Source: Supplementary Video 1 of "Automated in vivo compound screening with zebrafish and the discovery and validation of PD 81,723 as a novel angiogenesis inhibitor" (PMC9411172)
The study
The authors screened a library of 727 compounds in living zebrafish embryos for effects on blood vessel growth, then tested one of them, PD 81,723, in zebrafish and in cultured human endothelial cells.

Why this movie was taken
To look at how the subintestinal vessels (SIVs) function, by viewing blood flow in them. Live, anaesthetised Tg(kdrl:EGFP;GATA-1:DsRed) larvae at 4 days post-fertilization (dpf), embedded in agarose, spinning disc confocal, 20x objective. Left panel: control (0.05% DMSO). Right panel: 64 µM PD 81,723. Embryos were treated from 10–11 h post-fertilization. Green (EGFP): endothelial cells, a 3D image taken just before the flow recording and used as a still backdrop. Red (DsRed): red blood cells, filmed in one plane at the middle of the SIVs, 100 images over 3 s, overlaid on the green. Each panel has a clock in seconds; it reads 0.00 s in both the first and last frames, so the clip probably repeats. Scale bars 50 µm. Head and tail directions are not labelled.

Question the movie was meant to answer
Where do red blood cells move in the SIVs, and how do flow and vessel layout compare between the two fish?

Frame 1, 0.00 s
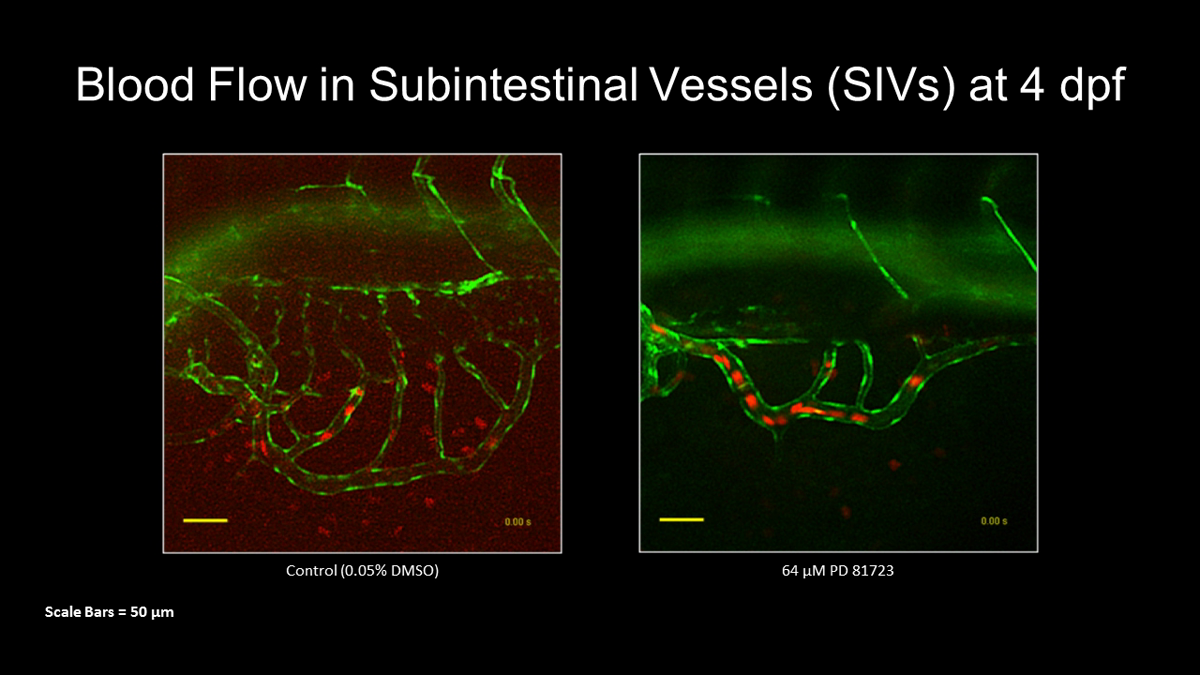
The subintestinal vessels form a basket of endothelial tubes between gut and yolk. In other zebrafish work, they arise from the posterior cardinal vein's floor (PMC4689221), receive blood from the supraintestinal artery through cross-branches, and drain through the ventral collecting vessel into the hepatic portal vein (PMC13723401), carrying absorbed yolk nutrients. Endothelial cells carry kdrl:EGFP and erythrocytes GATA-1:DsRed, so the recording asks which tubes are open and perfused. PD 81,723, known as an allosteric enhancer of the adenosine A1 receptor, was present since before these vessels formed, so any difference could reflect altered growth, altered flow or both.

The control has built a deep basket, its ventral vessel looping more than 200 µm below the gut and joined by many cross-branches. The treated larva has a shallower arcade, under half that depth, with about three clear cross-branches, a small vessel loop at one end and a thin ventral spur that may be a stalled or regressing sprout. Its plexus has nonetheless lumenized: erythrocytes sit in near single file between paired endothelial walls, and some occupy a cross-branch. Control erythrocytes are spread among several branches and the ventral vessel. Labelled spots also lie outside the outlined tubes in both fish; whether they are circulating cells cannot be told yet. One frame shows blood entry, not direction or speed, and one fish per condition cannot establish a drug effect.

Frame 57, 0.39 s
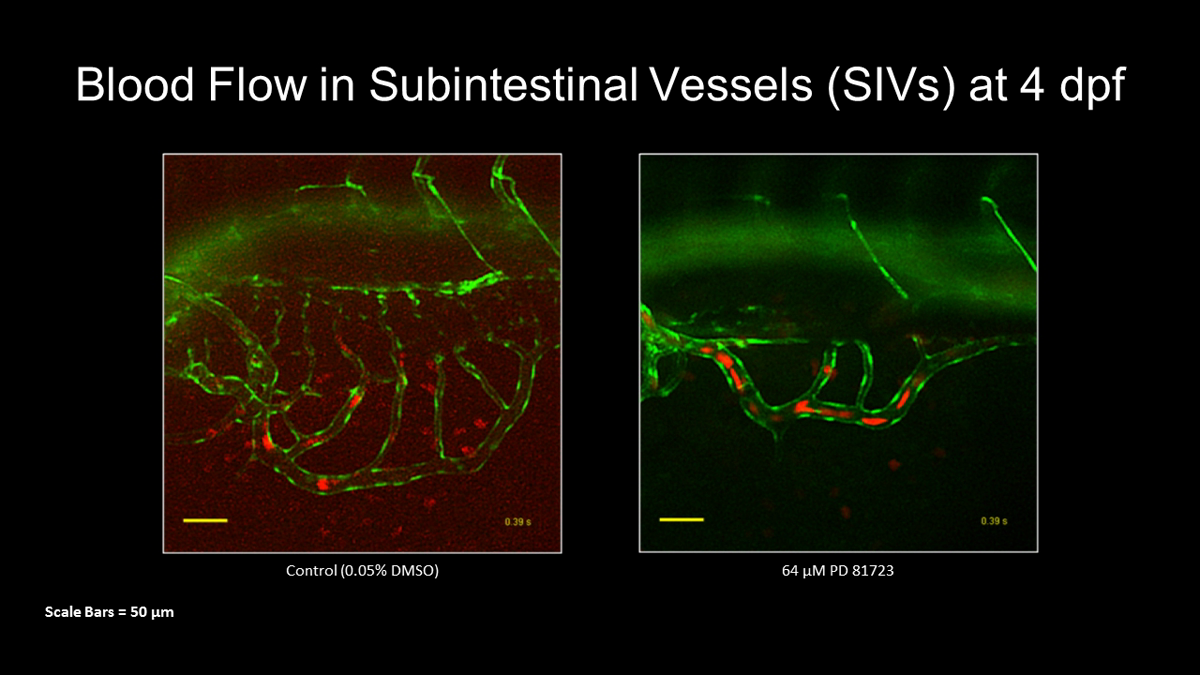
The pressure drop across the basket drives blood ventrally down the cross-branches and along the ventral vessel. In the control, a bright erythrocyte or small cluster rides along the ventral vessel from its far arm past the lowest point, while others descend a cross-branch, join the collecting channel and turn up the drainage limb. The first speeds up to nearly 0.7 mm/s and then slows to about 0.3 mm/s, probably with the heartbeat, because the cross-branch cells quicken and slow at nearly the same moments. This fits a venous collector, so the drainage side is probably toward the liver and head.

The treated larva's cells stream the same way through its shallow arcade, at roughly 0.4 mm/s along the base and 0.25–0.3 mm/s in the drainage limb. The smaller plexus therefore still conducts blood. At its drainage end, two erythrocytes also climb one limb of the small loop into the outflow at about 0.3 mm/s, a second perfused route. The erythrocyte in its cross-branch creeps only about 5 µm, suggesting very weak flow there.

Most spots outside the tubes stay put in both fish, so they are probably stationary cells or autofluorescence rather than blood crossing the yolk.

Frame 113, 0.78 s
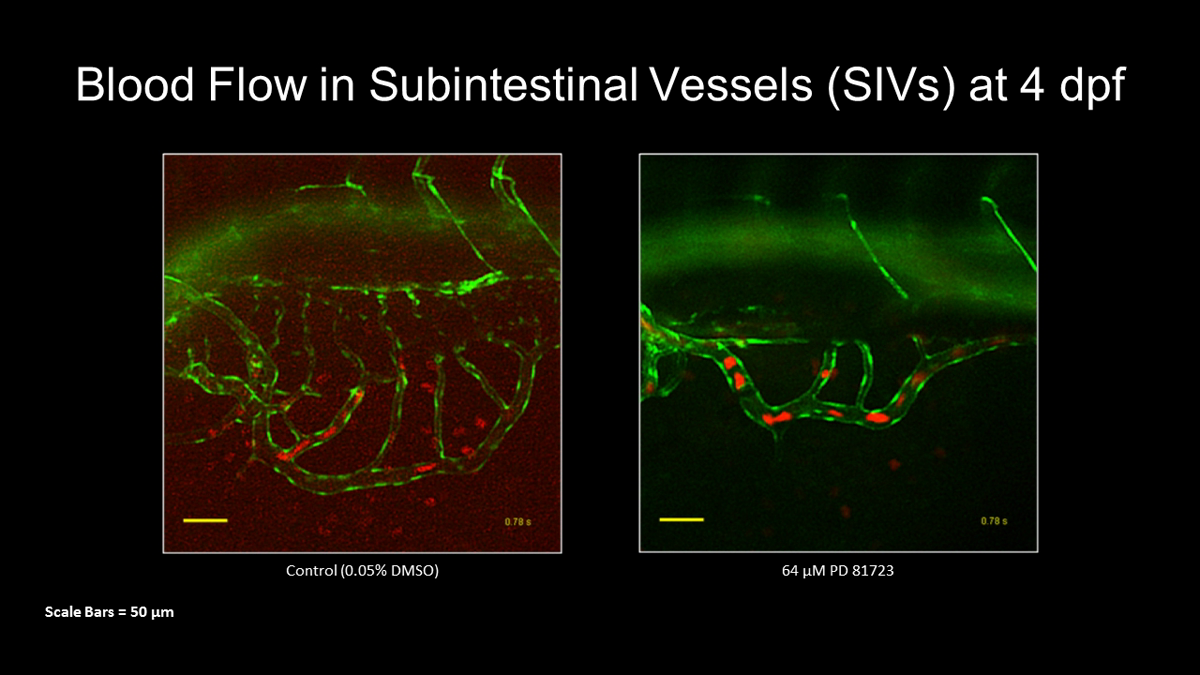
Pulsatile pressure keeps blood moving toward the same drainage limb. In the control, the erythrocyte low in the ventral vessel starts at about 0.3 mm/s, speeds up to 0.5–0.6 mm/s and turns up the limb. This second slow-to-fast change fits the heartbeat, though the vessel's changing calibre could contribute.

Behind it, the collector stays almost free of cells until another erythrocyte appears near the foot of a far branch and moves the same way. Meanwhile, one erythrocyte comes down the thin upper branch and others enter at the bend below it, so a file fills one cross-branch and descends to its junction with the collector. Red cells thus enter the branches unevenly; tubes without them may still carry plasma.

The treated larva's arcade carries a denser train that pulses less deeply than the control's, at about 0.4–0.5 mm/s along the base and nearer 0.3 mm/s in the drainage limb, so its reduced layout has not prevented through-flow. More cells pass through the loop at the drainage end and rejoin the outflow. Its cross-branch erythrocyte creeps at only about 0.015 mm/s, so flow there is very weak. Faint signal in the control's next cross-branch is just as slow, at about 0.01 mm/s, so a sluggish branch cannot be attributed to the drug.

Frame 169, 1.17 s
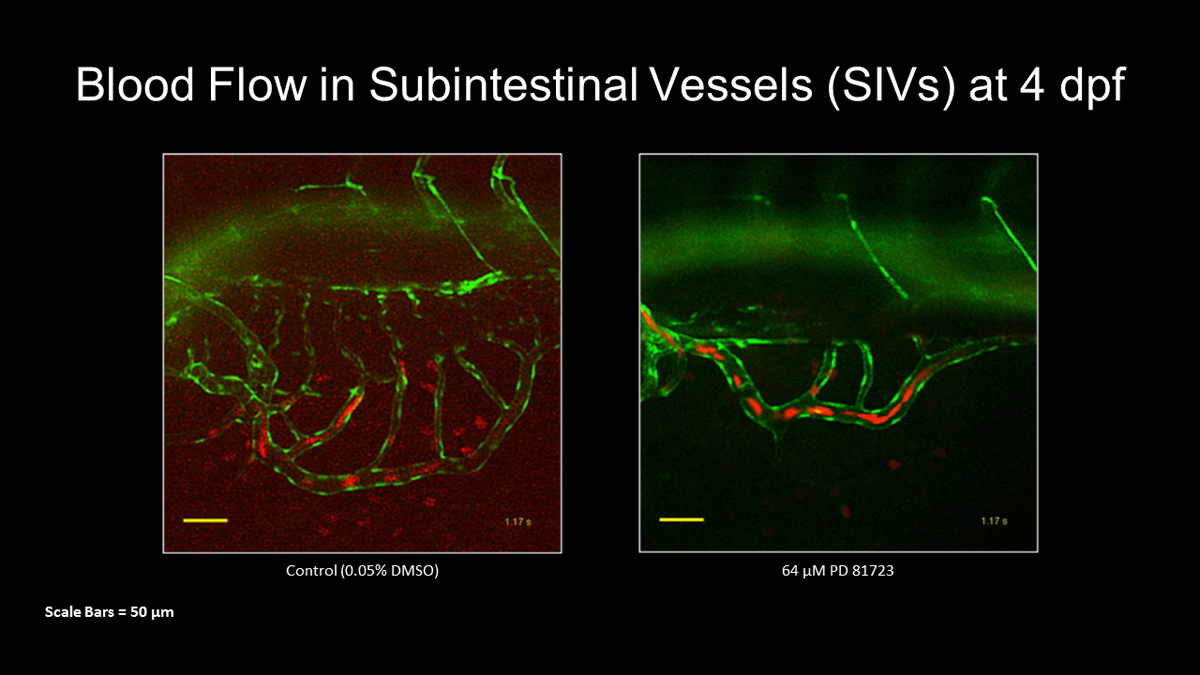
Flow in both baskets slows within this interval. In the control, two erythrocytes travelling along the ventral vessel slow together, from about 0.6–0.7 to 0.35–0.5 mm/s, with the leader turning up the drainage limb. Separated cells braking at once suggests a shared pressure wave, probably the heartbeat, rather than local calibre. The earlier file clears into the limb; new erythrocytes then come down a thin upper branch and across a side link, converge, and refill the same cross-branch. The control plexus is thus a network in which several feeders share one channel.

The treated arcade also pulses, but less deeply: cells along its base slow from roughly 0.5 to 0.4 mm/s while those in the drainage limb travel at 0.25–0.3 mm/s. As a dense train enters from the far limb, its lead cells reach the convergence at the drainage end, where two more erythrocytes round the small loop and rejoin the outflow. The cross-branch erythrocyte speeds up from its slow creep and moves about 20 µm toward the arcade (about 0.05 mm/s), so that branch is open but weakly perfused, probably because there is little pressure difference across it.

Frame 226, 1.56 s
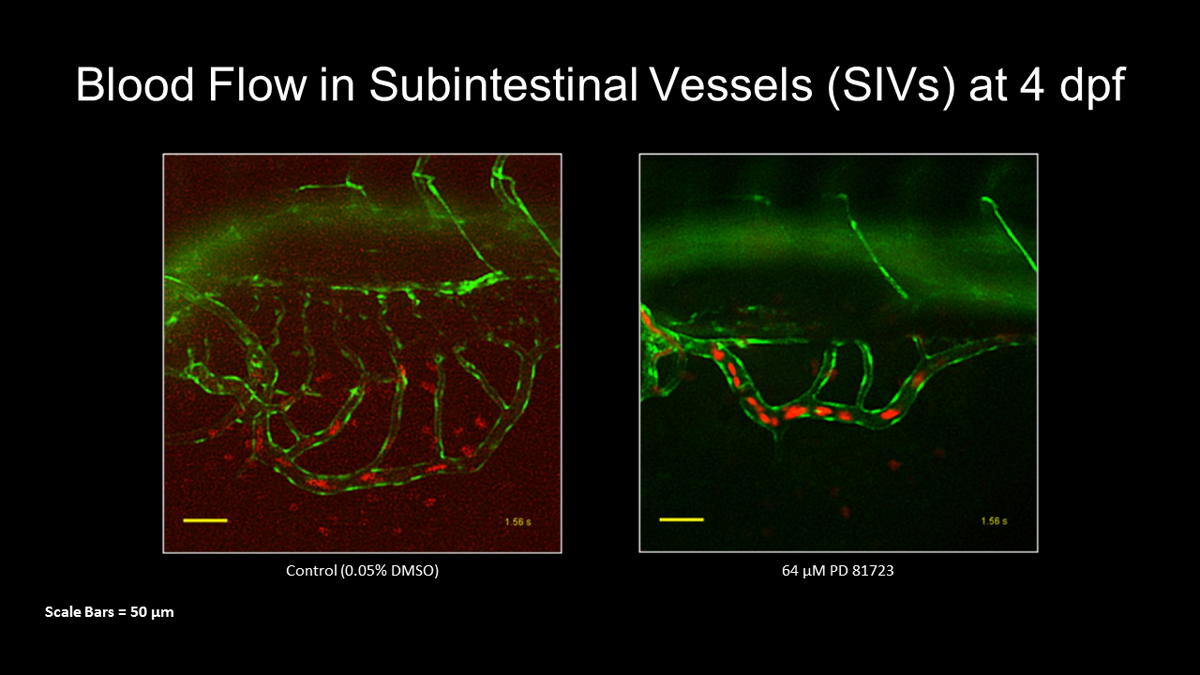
The plexus is now redistributing red cells between its parallel feeders. In the control, the file in the cross-branch drains into the collector within about 0.2 s, and only a lone erythrocyte follows it down; this one appears at the bend while the link and the upper branch are empty, so a further feeder probably joins there from another depth. Meanwhile, well-spaced cells from the far arm supply the ventral vessel, moving at roughly 0.4–0.6 mm/s. Cell supply to each branch is thus intermittent, probably because erythrocytes split unevenly at upstream forks.

In the treated larva, the slow cross-branch erythrocyte quickens to nearly 0.1 mm/s, reaches the junction and merges with the arcade's stream by about 1.4 s, leaving the branch without an obvious successor. This shows that the branch opens into the arcade and drains into it. The neighbouring cross-branch shows no clear erythrocytes, though plasma may still pass through it. The dense train's tail rounds the far bend at about 0.4 mm/s, followed by spaced single cells. Its crowding was therefore transient, which argues against a downstream blockage and makes momentary cell density a poor measure of flow.

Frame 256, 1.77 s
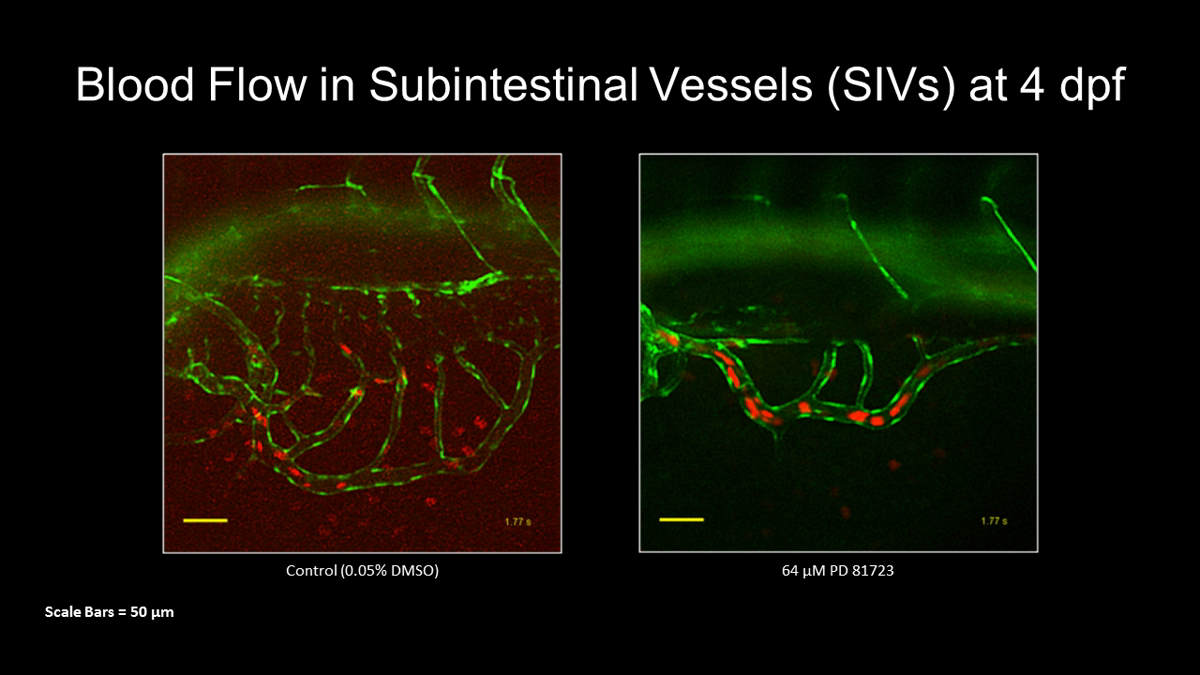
Both baskets keep draining in one direction, while the control's feeder network begins to reload. A lone erythrocyte descends the control cross-branch to the collector. Upstream, a new cell comes down the thin upper branch at about 0.3 mm/s while another inches along the side link at only about 0.1 mm/s, both heading for the same cross-branch. Its filling therefore repeats by the same two routes, although two episodes cannot show whether the heartbeat sets their timing. In the ventral vessel, spaced cells slow from about 0.55 to 0.35 mm/s, with only one clear newcomer behind them.

The treated arcade carries cells at about 0.4 mm/s along its base and 0.3 mm/s in the drainage limb, a little slower than the control's collector. Its leading cells pass the convergence toward the field's edge, so the outflow is open, and an erythrocyte climbs out of the small loop to join them. Another close group rounds the far bend, suggesting that red cells arrive in clumps. The cross-branches contribute no clear erythrocyte, and the faint, motionless signal beside one is probably outside its lumen. Red-cell traffic here runs mainly along one arcade, with the loop as a lesser route, whereas the control spreads it over several feeders.

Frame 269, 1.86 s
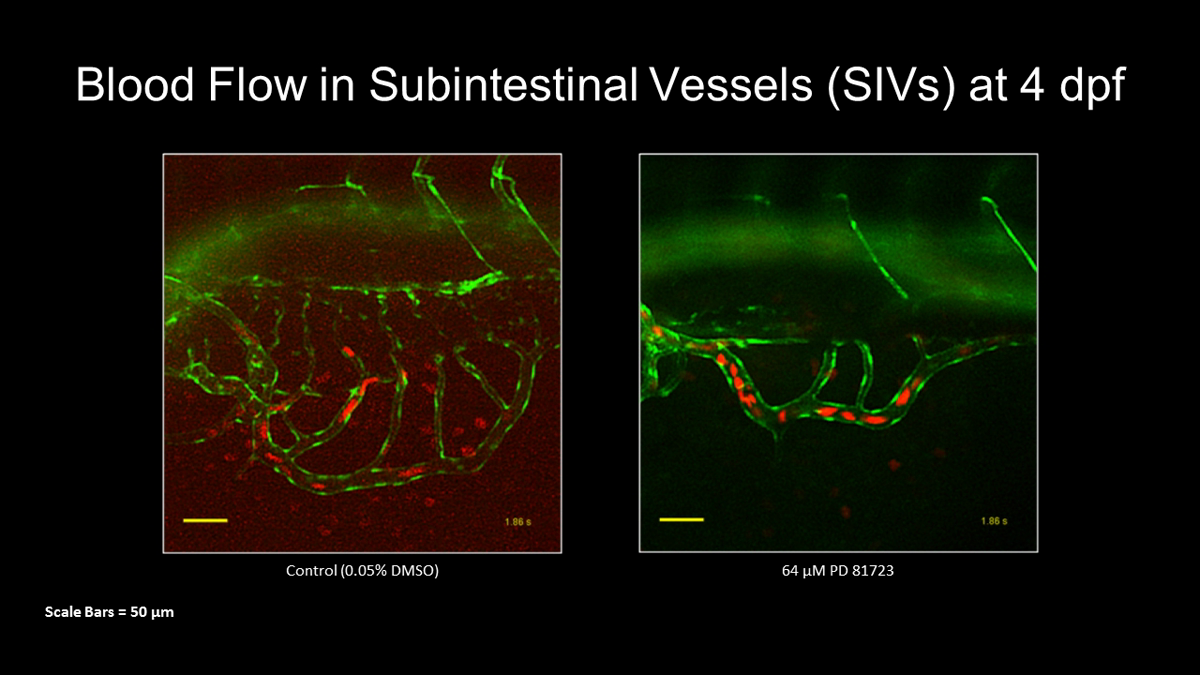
A pulse of faster flow now reaches the control basket. The trailing erythrocyte in its ventral vessel speeds up from about 0.35 to 0.7 mm/s, while the lead cell entering the cross-branch hardly moves at first and then descends at roughly 0.4 mm/s. Acceleration in two separate tubes at once points to a shared pressure rise, probably the heartbeat. Both cells lengthen as they speed up, but motion during each exposure could account for that as well as squeezing in a narrow lumen.

A second cell follows round the bend from the side link, whereas the one in the thin upper branch nearly stalls. The link therefore supplies this refill, perhaps because its stream holds back the weaker feeder at their junction. Another erythrocyte approaches the drainage limb through a short neighbouring branch, adding a further perfused route.

The treated arcade keeps flowing at about 0.3–0.4 mm/s without a clear surge, and its cross-branches still deliver no obvious erythrocytes. The two hearts are not synchronised, so this brief mismatch says nothing about the drug.

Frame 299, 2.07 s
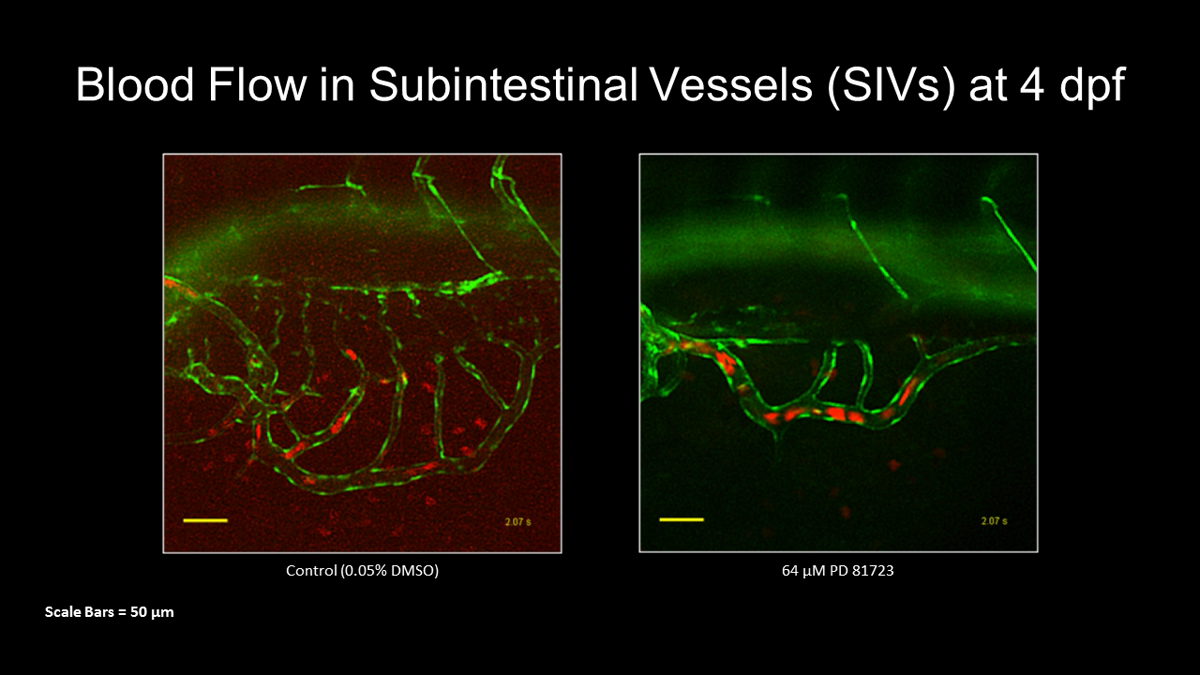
The control basket's outflow route now shows. Beyond the convergence, erythrocyte signal runs up the large vessel and reaches the field's edge at roughly 0.4–0.5 mm/s, extending the drainage path, which is probably hepatic. The surge then fades in the cross-branch: its trailing cell slows from about 0.4 to 0.2 mm/s, while the cell ahead draws away toward the collector. The ventral vessel's cell apparently averages about 0.5 mm/s as another follows, so the two tubes do not share one speed even though they pulse together. The thin upper branch's erythrocyte is still stalled after more than 0.2 s, yet another cell appears in the side link. This fits the link's stream holding back the weaker feeder, though lodging in a narrow lumen could also explain it.

In the treated arcade, the next pulse quickens the base from about 0.37 to 0.47 mm/s and the drainage limb from about 0.23 to 0.3 mm/s. Both segments respond, but the limb stays slower, perhaps because its lumen is slightly wider or because it tilts out of the filmed plane. Cells arriving from the faster base close up on those ahead, so clumps may form partly by catching up. The two middle cross-branches still add no clear erythrocytes.

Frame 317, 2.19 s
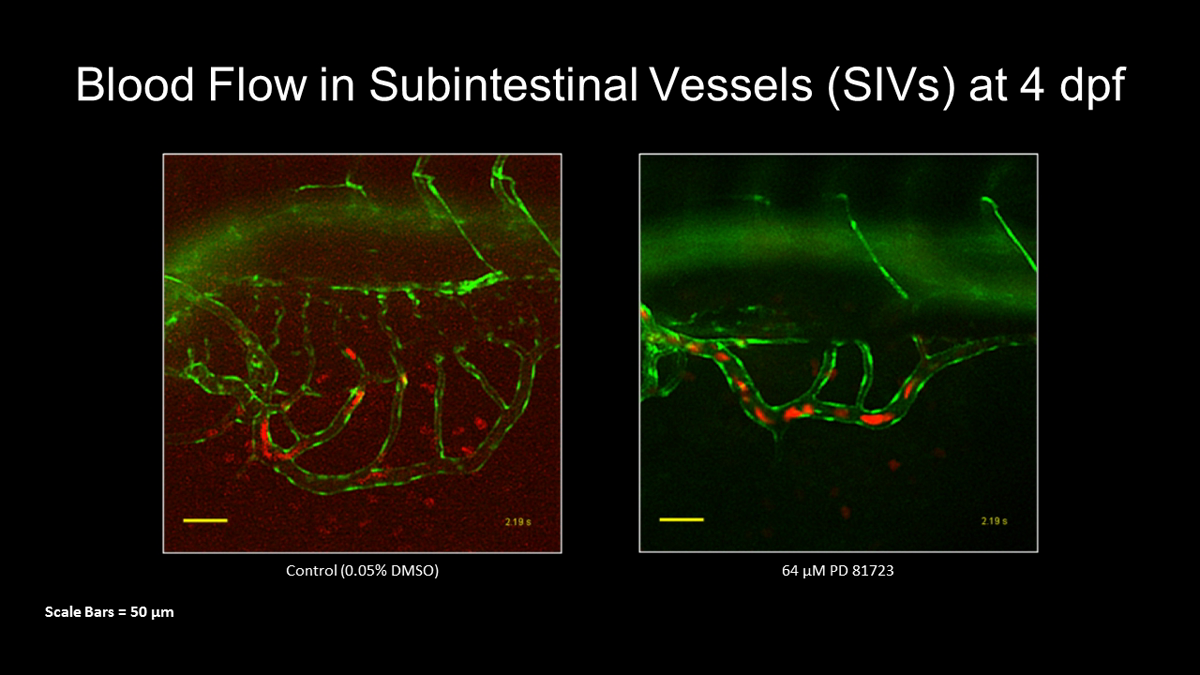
Blood from two control feeders now converges at the foot of the drainage limb. The last cross-branch erythrocyte apparently speeds up again to roughly 0.4–0.5 mm/s, leaving mid-branch empty, and signal crowds into a long file where the branch meets the ventral vessel. The ventral vessel's next cell follows at about 0.4–0.5 mm/s. Upstream, the side-link erythrocyte rounds the bend into the cross-branch at about 0.3 mm/s, while the thin upper branch's cell, just short of that junction, stays stalled for over 0.3 s. This fits either explanation, competition from the link or lodging.

The treated arcade is now near the top of its pulse: cells along the base travel at roughly 0.45 mm/s and those in the drainage limb reach 0.35–0.4 mm/s. The limb thus speeds up with the base while remaining slower, which argues against an obstruction. An erythrocyte turns up from the convergence to the field's edge, extending this fish's outflow route. Its two middle cross-branches still deliver no clear erythrocytes, but faint signal creeps down the short cross-branch beside the far limb at a few hundredths of a millimetre per second.

